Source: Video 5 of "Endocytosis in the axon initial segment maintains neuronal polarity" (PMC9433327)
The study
The authors use the PVD sensory neuron of living, anaesthetised C. elegans, which has one branched dendrite and one unbranched axon, to ask how membrane receptors are kept in the proper part of a neuron and what endocytosis does in this.

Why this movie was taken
It is one of a pair, dendrite and axon, filmed in apa-2 loss-of-function mutants, which lack normal function of the clathrin adaptor AP-2. DMA-1, a transmembrane receptor needed for PVD dendrite branching, is tagged with GFP at its own gene, in chosen cells only (FLPon). One panel shows a short stretch of neurite in inverted grey, so darker means more DMA-1-GFP. Worms in this study were normally imaged at the L4 stage on a spinning-disk confocal. The printed clock runs from 0 to 121.8 s. Scale bar 1 µm. Unsure: the label in the frames says axon, but the legend for Video 5 says dendrite, so which neurite is shown is not certain.

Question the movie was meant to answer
How is DMA-1-GFP distributed along this stretch of neurite in the mutant, and does any of it move over about two minutes?

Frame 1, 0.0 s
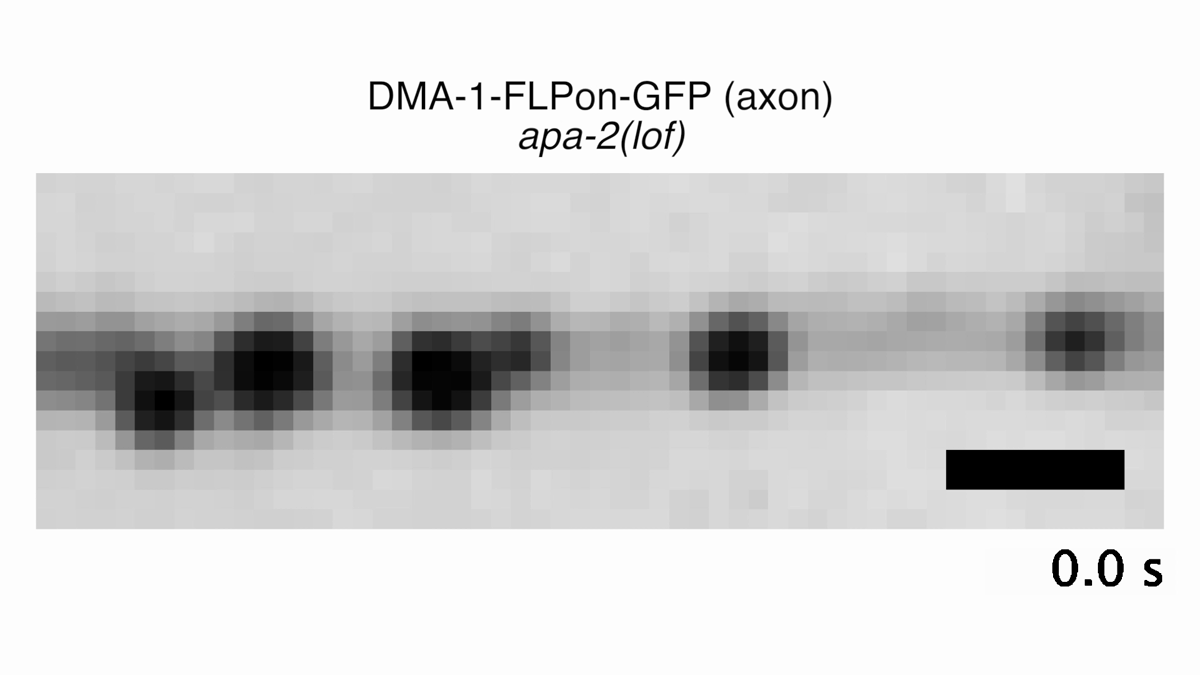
PVD is a sensory neuron with one branched dendrite and one unbranched axon, and DMA-1 is the transmembrane receptor its dendrite needs in order to branch. In earlier work, DMA-1 on the dendrite surface bound SAX-7 and MNR-1 on the neighbouring epidermis together with muscle-derived LECT-2 (PMC5079751). A neuron sets the amount of such a receptor in each compartment by balancing vesicle delivery against endocytosis. AP-2 normally gathers cargo into clathrin-coated pits, so this mutant tests what becomes of DMA-1 when that uptake route is impaired. The label says axon and the legend says dendrite. The companion movie of the same mutant has the reverse mismatch, and its DMA-1 is diffuse, as its legend says of the axon. The two labels were therefore probably exchanged and this is probably the dendrite, but I will call it simply the neurite.

At the start, the neurite holds DMA-1-GFP in two forms: five main puncta, one with a smaller punctum against its side, and a weak continuous signal along the shaft between them. The puncta are about half a micrometre across and crowded toward one end. They are probably vesicles or endosomes; in wild type, most puncta of transgenic DMA-1::GFP overlapped the late-endosome marker RAB-7 (PMC4669152). Receptor clusters on the membrane would look the same. The faint shaft signal fits receptor spread in the plasma membrane. At the crowded edge a stretched signal more than twice as strong could be a carrier or denser surface receptor. A single frame cannot show what is mobile.

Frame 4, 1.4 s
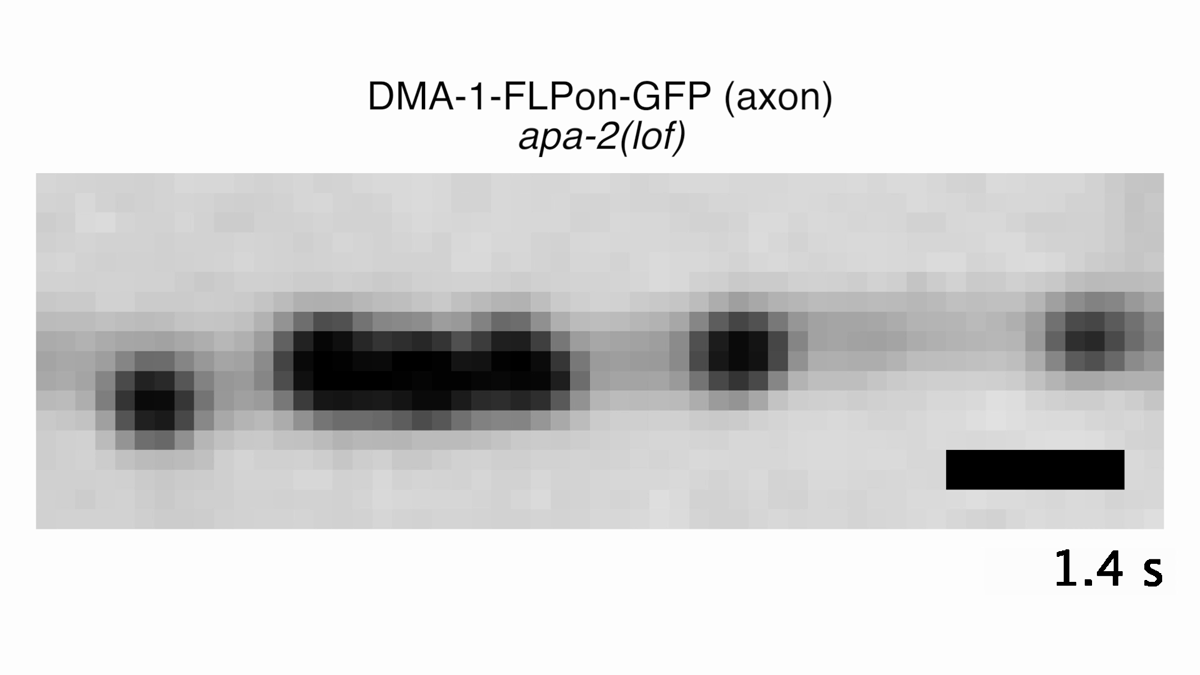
DMA-1-GFP is mobile in part of this neurite. Within 1.4 s, the second punctum from the crowded end has shifted about 0.4 µm or been replaced, and the cluster has become one continuous body about 1.6 µm long with three strong peaks. Two of these lie where the third punctum and its small neighbour were, but the neighbour's place is now as strong as the rest, so DMA-1 has been added there. At the same time the stretched signal at the crowded edge has dropped to the faint shaft level, by roughly as much as the joined body has gained. A carrier from that edge therefore probably ran past the first punctum into the cluster, covering at least 1 µm (0.7 µm/s or faster), a speed that suits motor-driven transport on microtubules. The estimate is rough because the strongest puncta are at the display limit. The join could be a membrane tubule, carriers passing within the resolution limit, or smear from movement during the exposure, so fusion is not shown.

The first, fourth and last puncta moved by no more than about 0.1 µm and are, for now, idle or held.

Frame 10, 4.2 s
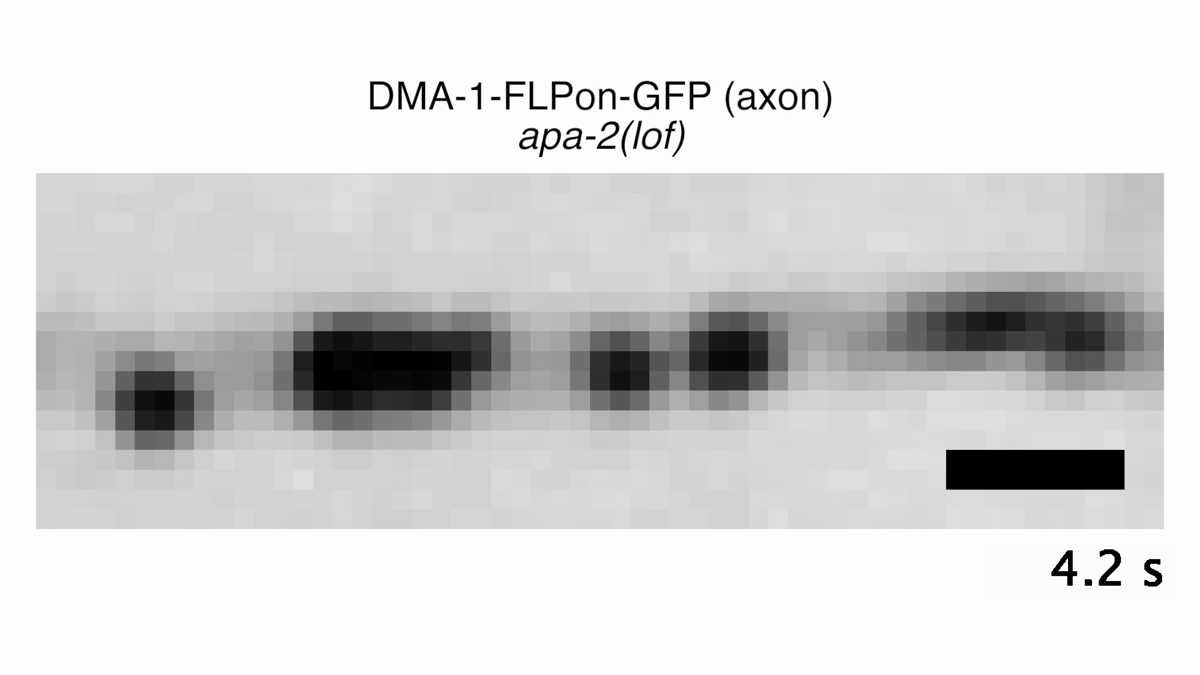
DMA-1-GFP leaves the joined body and moves toward the sparser end of the neurite. By 2.8 s its leading part had pulled away and bridged the gap to the fourth punctum. By 4.2 s the bridge has cleared, leaving a separate punctum about 0.6 µm short of the fourth. The body left behind still spans about 1.2 µm, enough for the second and third puncta and the small neighbour, so the departing DMA-1 probably includes the carrier that came in from the crowded edge. The joined body therefore comes apart again, which argues against a lasting fusion and favours carriers meeting or passing, or a tubule that split.

New signal, about 1 µm long, now lies against the last punctum, where the shaft was nearly empty 1.4 s earlier. A carrier may have run past the fourth punctum at 1.3 µm/s or more, still within the range of microtubule motors, but entry from the far end is also possible. Its stretched form could be a tubule or motion during the exposure.

The first, fourth and last puncta have hardly moved, so mobile and stationary DMA-1 share this stretch.

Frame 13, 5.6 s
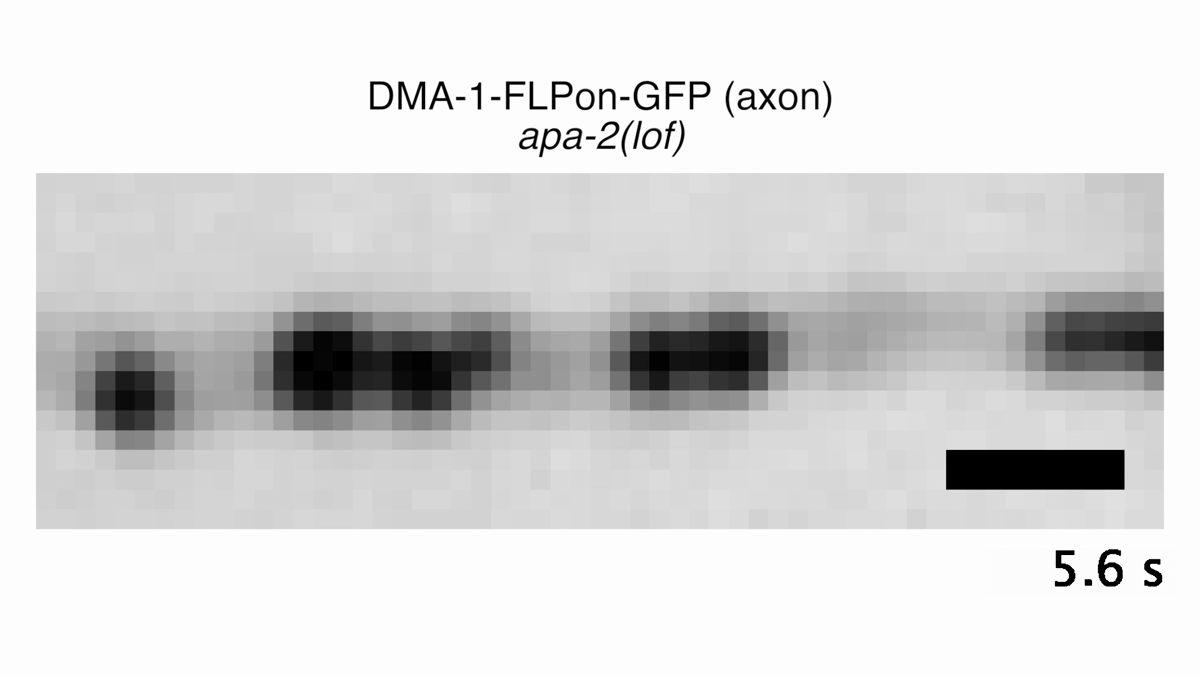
DMA-1-GFP keeps moving toward the sparser end of the neurite. The long carrier beside the last punctum has advanced, its trailing edge by at least about 0.8 µm in 1.4 s (0.55 µm/s or faster), leaving only faint shaft signal behind. This speed fits microtubule motors better than free diffusion of such a large structure. It also favours arrival from the crowded side, since entry from the far end would now require a reversal. The carrier overlaps the last punctum at the edge of view, so whether that punctum stayed put is unclear.

The punctum that left the joined body has crept another 0.2 µm and now abuts the nearly stationary fourth. They still show two peaks, so this is contact or close passing, not demonstrated fusion.

The joined body now resolves into two strong peaks and a shoulder, matching the second and third puncta and the small neighbour seen at the start. The departed punctum and the long carrier are therefore probably additional DMA-1 structures that entered from the crowded end and passed through or over the cluster, although exchange of identities within it cannot be excluded.

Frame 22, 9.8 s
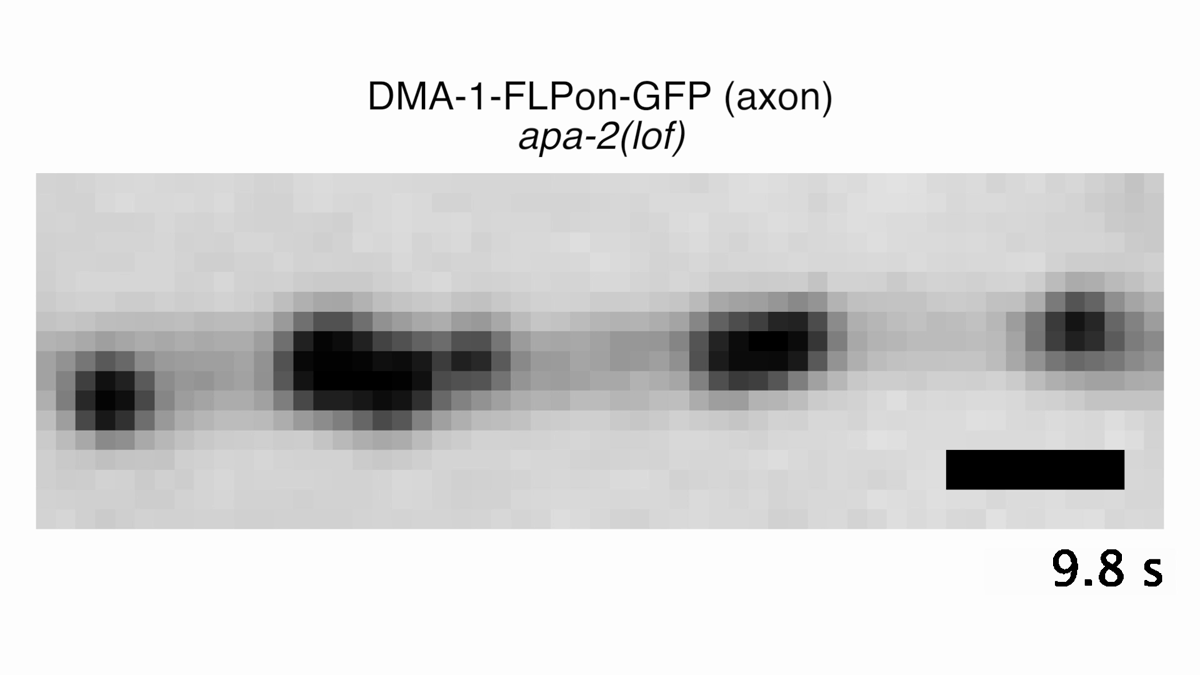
The neurite now moves DMA-1 slowly and in short steps, with no fast run resolved. The two puncta in contact near the middle draw into one body by 8.4 s and together shift about 0.4 µm toward the sparser end, averaging 0.09 µm/s. The front of the pair stands still between 7.0 and 8.4 s while the rear keeps closing on it, then both advance. They are probably two carriers on the same track, tethered, overlapping or fused; this resolution cannot tell. Since both ends of the pair advanced, the fourth punctum is not anchored.

The first punctum instead steps about 0.15 µm the other way and then stays. Within the joined body, the second peak also drops back toward the first, leaving the shoulder as a more distinct punctum. Opposite movements argue against simple worm drift; motors of opposing polarity or brief tethering could explain them.

At the sparser end, the stretched signal thins to one compact punctum, probably because the carrier moved out of view, though a shortening tubule would look similar.

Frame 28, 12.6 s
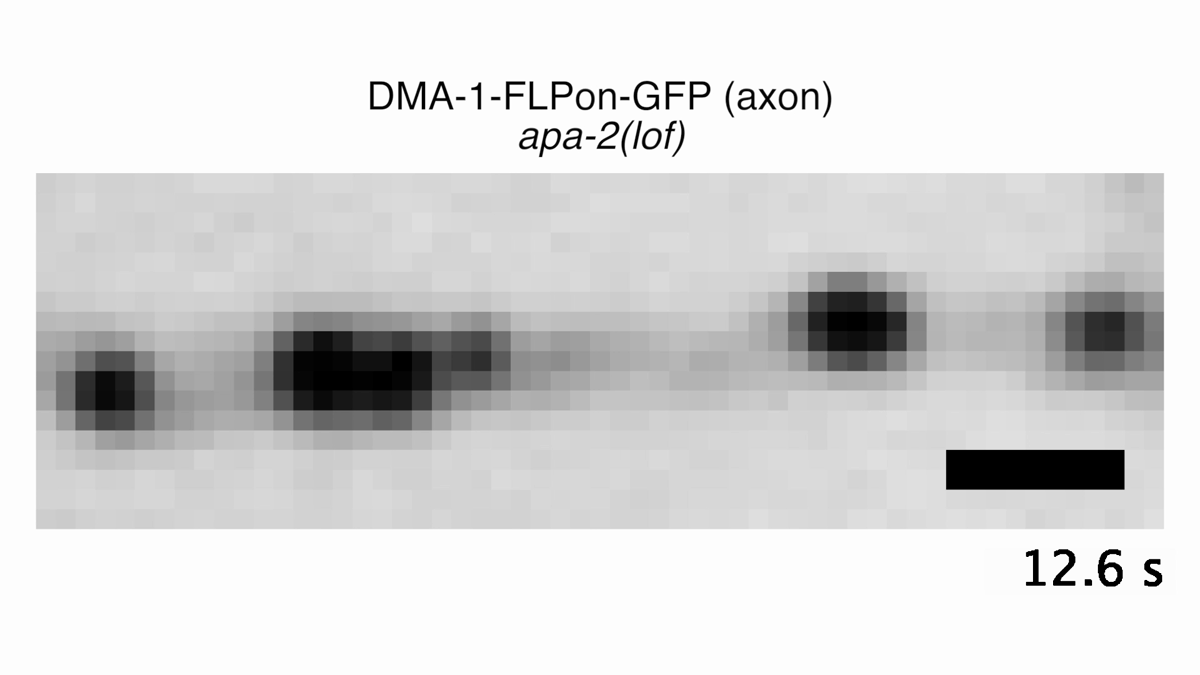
The DMA-1 body near the middle of the neurite now moves faster. It covers about 0.5 µm toward the sparser end in 2.8 s, roughly 0.3 µm in the first half and 0.2 µm in the second. Its average of about 0.18 µm/s is around twice its earlier pace, but still slow for an unimpeded motor run. Brief pauses, drag or opposing motors could explain this.

The two-lobed body also shortens into one round punctum by 12.6 s. The two carriers thus travelled together, and probably either fused or became too tightly stacked to resolve; a single elongated endosome rounding up would look the same.

The last punctum creeps about 0.15 µm the same way, while the first punctum and the joined body with its shoulder hold their positions along the neurite. Movement confined to one part of the stretch argues against whole-worm drift. Only faint shaft signal remains where the carrier had been, so most of its resolved DMA-1 moved with it.

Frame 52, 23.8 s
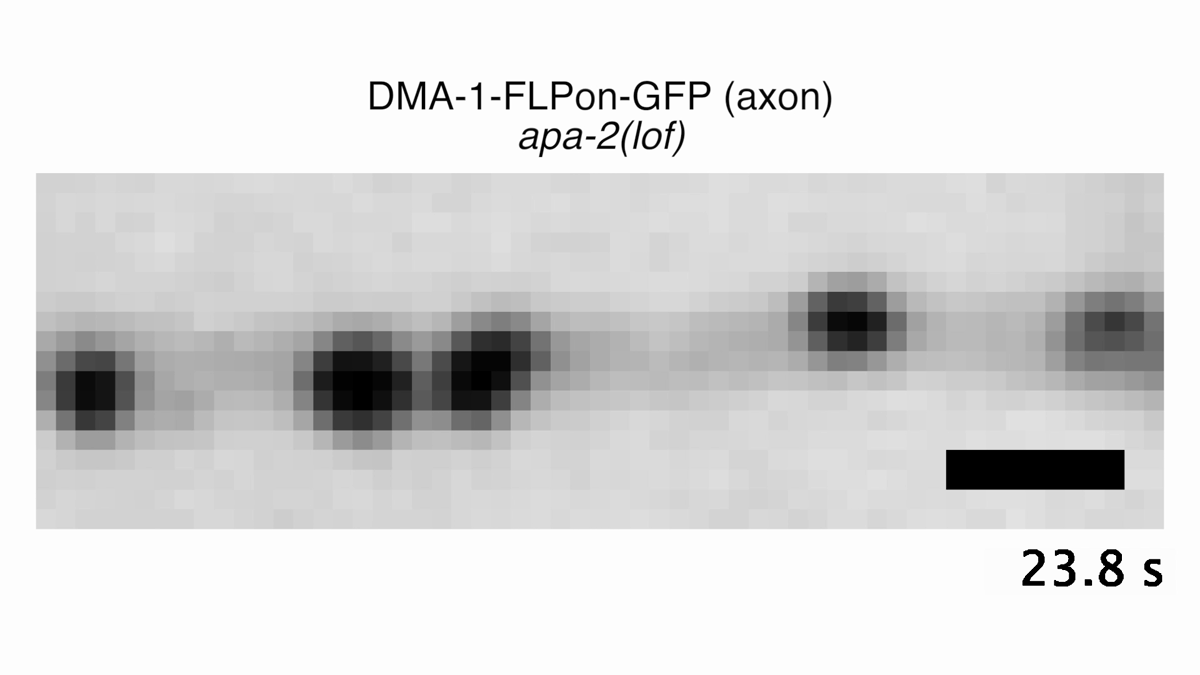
DMA-1-GFP leaves the middle body as a smaller carrier by 14.0 s. It separates by about 0.6 µm toward the sparser end and reaches the last punctum by 15.4 s, averaging roughly 0.4 µm/s, which is plausible for interrupted motor transport. The parent punctum is left smaller and only wanders by about 0.15 µm. The pair I thought had probably fused was thus more likely stacked, although fission after fusion remains possible. The arriving signal is no longer distinct by 18.2 s, and the last punctum is weaker, so DMA-1 probably left the view rather than accumulated there.

The joined body holds together until 19.6 s, then opens by 21.0 s. By 23.8 s its two parts lie about 0.7 µm apart, the second having drawn up against the shoulder punctum. Both parts shift toward the sparser end, the second further. The mutant neurite therefore still moves DMA-1 in brief runs between long pauses, and its apparently stationary clusters can regroup.

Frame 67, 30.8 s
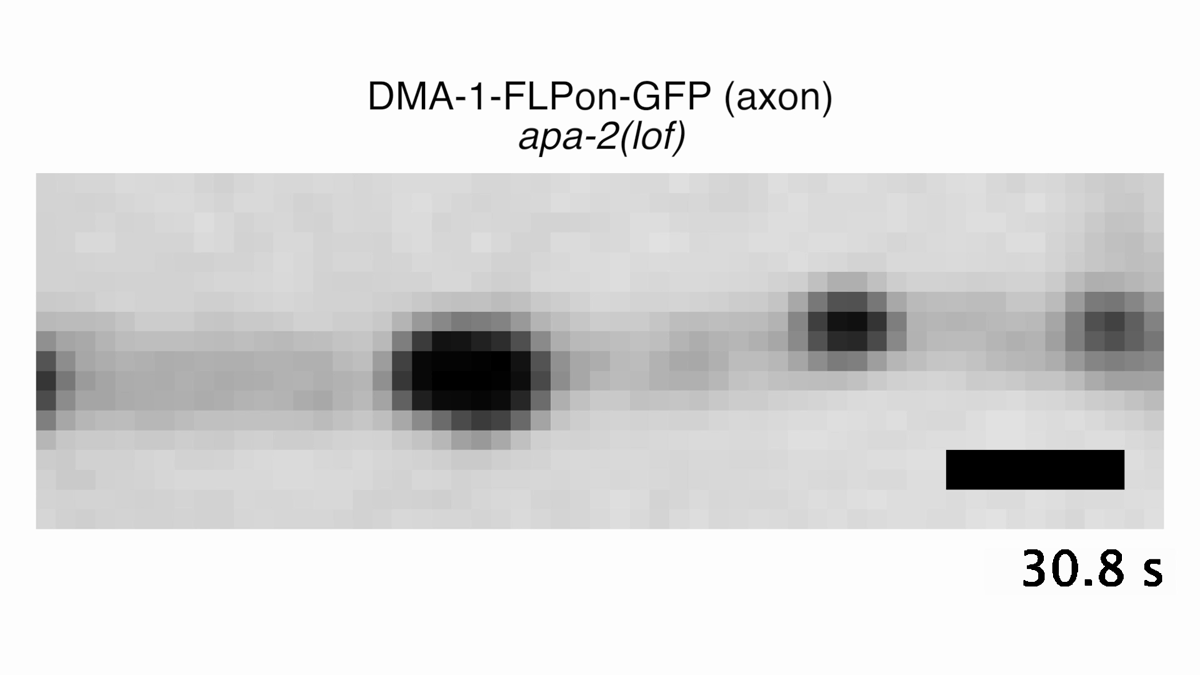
The neurite gathers DMA-1-GFP back into one compact body while drawing another DMA-1 structure the opposite way. The two parts that had opened stay about 0.7 µm apart until 26.6 s. The rear part then closes on the front part, which barely shifts. The trailing edge advances about 0.5 µm by 30.8 s (about 0.12 µm/s), leaving a dense body about 0.9 µm long. A motor could be hauling the rear carrier up against a tethered one, or a membrane link between them could be shortening. Since this cluster has joined and separated before, close stacking remains as likely as fusion.

The front part had rounded up by 26.6 s, losing its slanted extension. A faint shaft patch ahead of it could be a small released carrier, but it is too weak to track.

The first punctum meanwhile creeps at least 0.3 µm the other way, partly leaving view, so the earlier impression that it was largely stationary no longer holds. The two puncta toward the sparser end hold still, so whole-worm drift cannot explain these opposing movements.

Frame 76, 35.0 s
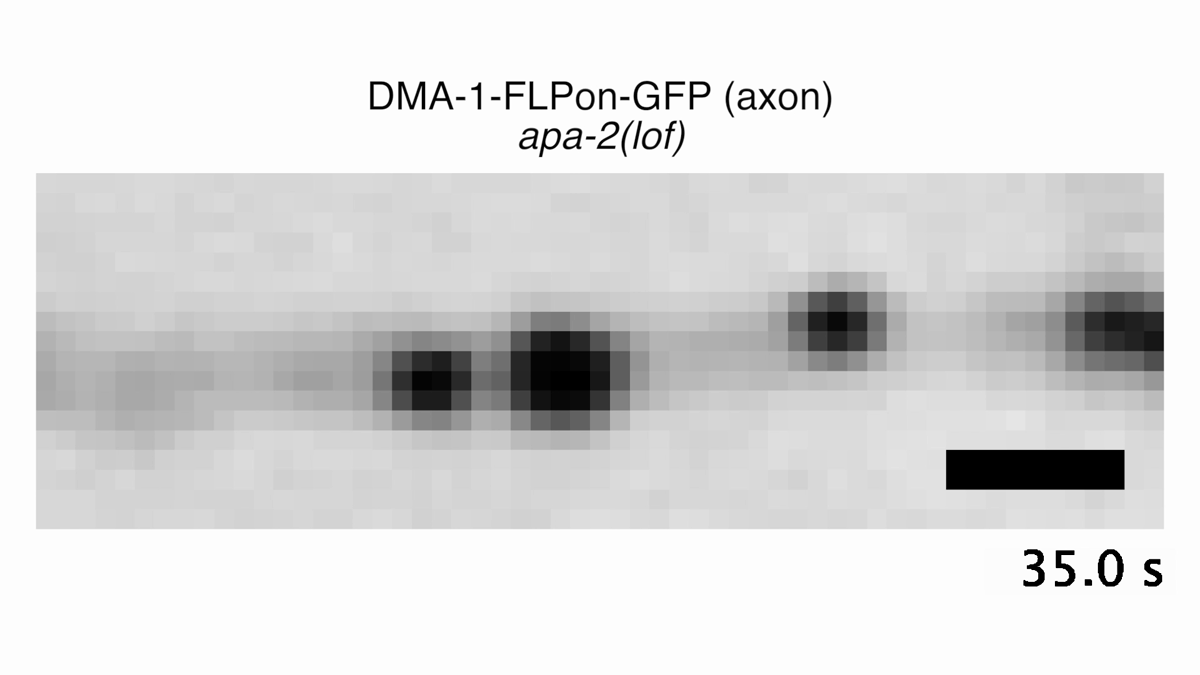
The neurite pulls its gathered DMA-1 body apart again, with the leading part doing the moving. The rear edge stays put while the front advances about 0.2 µm by 33.6 s, stretching the body along the shaft. It then splits by 35.0 s into a smaller rear punctum and a larger front one about 0.7 µm apart, with weak signal between them. A motor is probably drawing the front carrier away from a tethered neighbour. The weak signal could be a thin membrane link or just overlapping blur. Reopening within about 4 s favours close stacking over lasting fusion, though fission of one endosome would look similar.

The first punctum is gone by 32.2 s, so it probably completed its move out of view. At the sparser end, signal beside the last punctum strengthens by 35.0 s. No strong carrier crosses the shaft beforehand, so this DMA-1 probably entered from beyond the view, hinting at traffic in both directions. The middle punctum stays nearly still, which again argues against drift.

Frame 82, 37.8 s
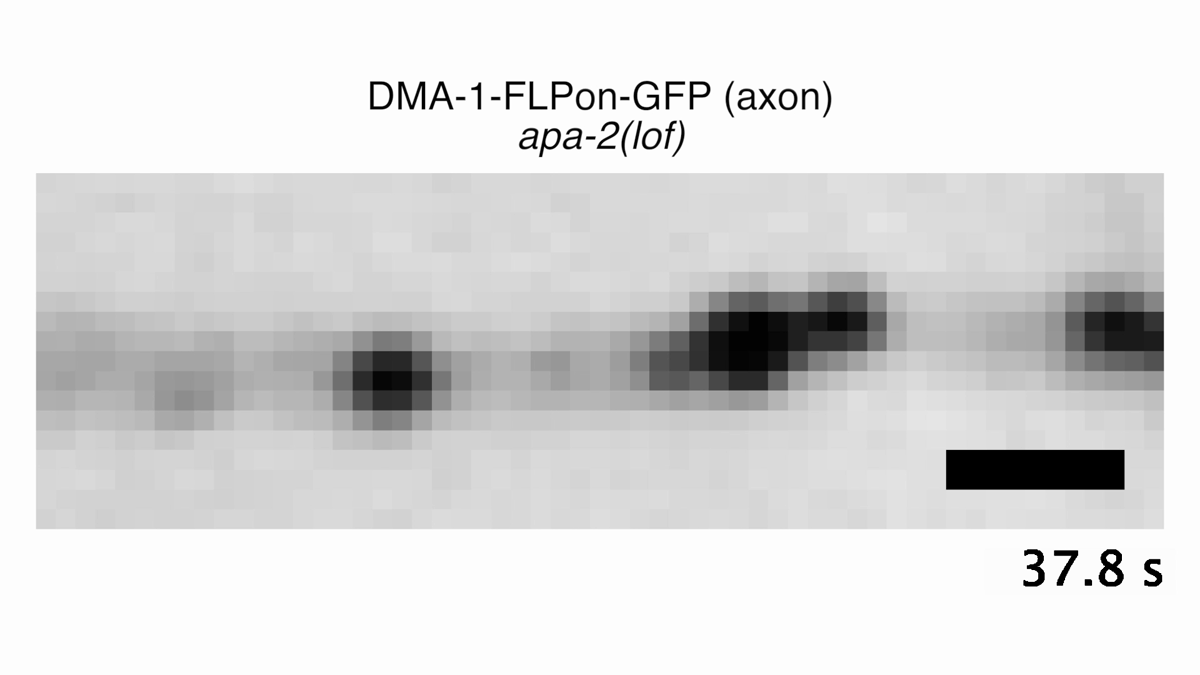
The neurite now sends its largest DMA-1 structure on a sustained run toward the sparser end. This front body covers about 0.5 µm by 36.4 s and 0.6 µm more by 37.8 s, nearly 0.4 µm/s overall, until it meets the middle punctum, which has not moved. Two steps in one direction without a resolved pause favour motor-driven transport of a large carrier over diffusion. The body trails a weaker tail in both steps, which could be a drawn-out tubule, a smaller carrier following, or motion during the exposure.

The rear punctum barely shifts at first, then steps about 0.2 µm the opposite way, so it was not firmly tethered as I suggested. Any membrane link between the two has probably broken, because only faint signal remains between them. Release of a link, or opposing motors, could explain the separation. Contact with the middle punctum again does not show fusion.

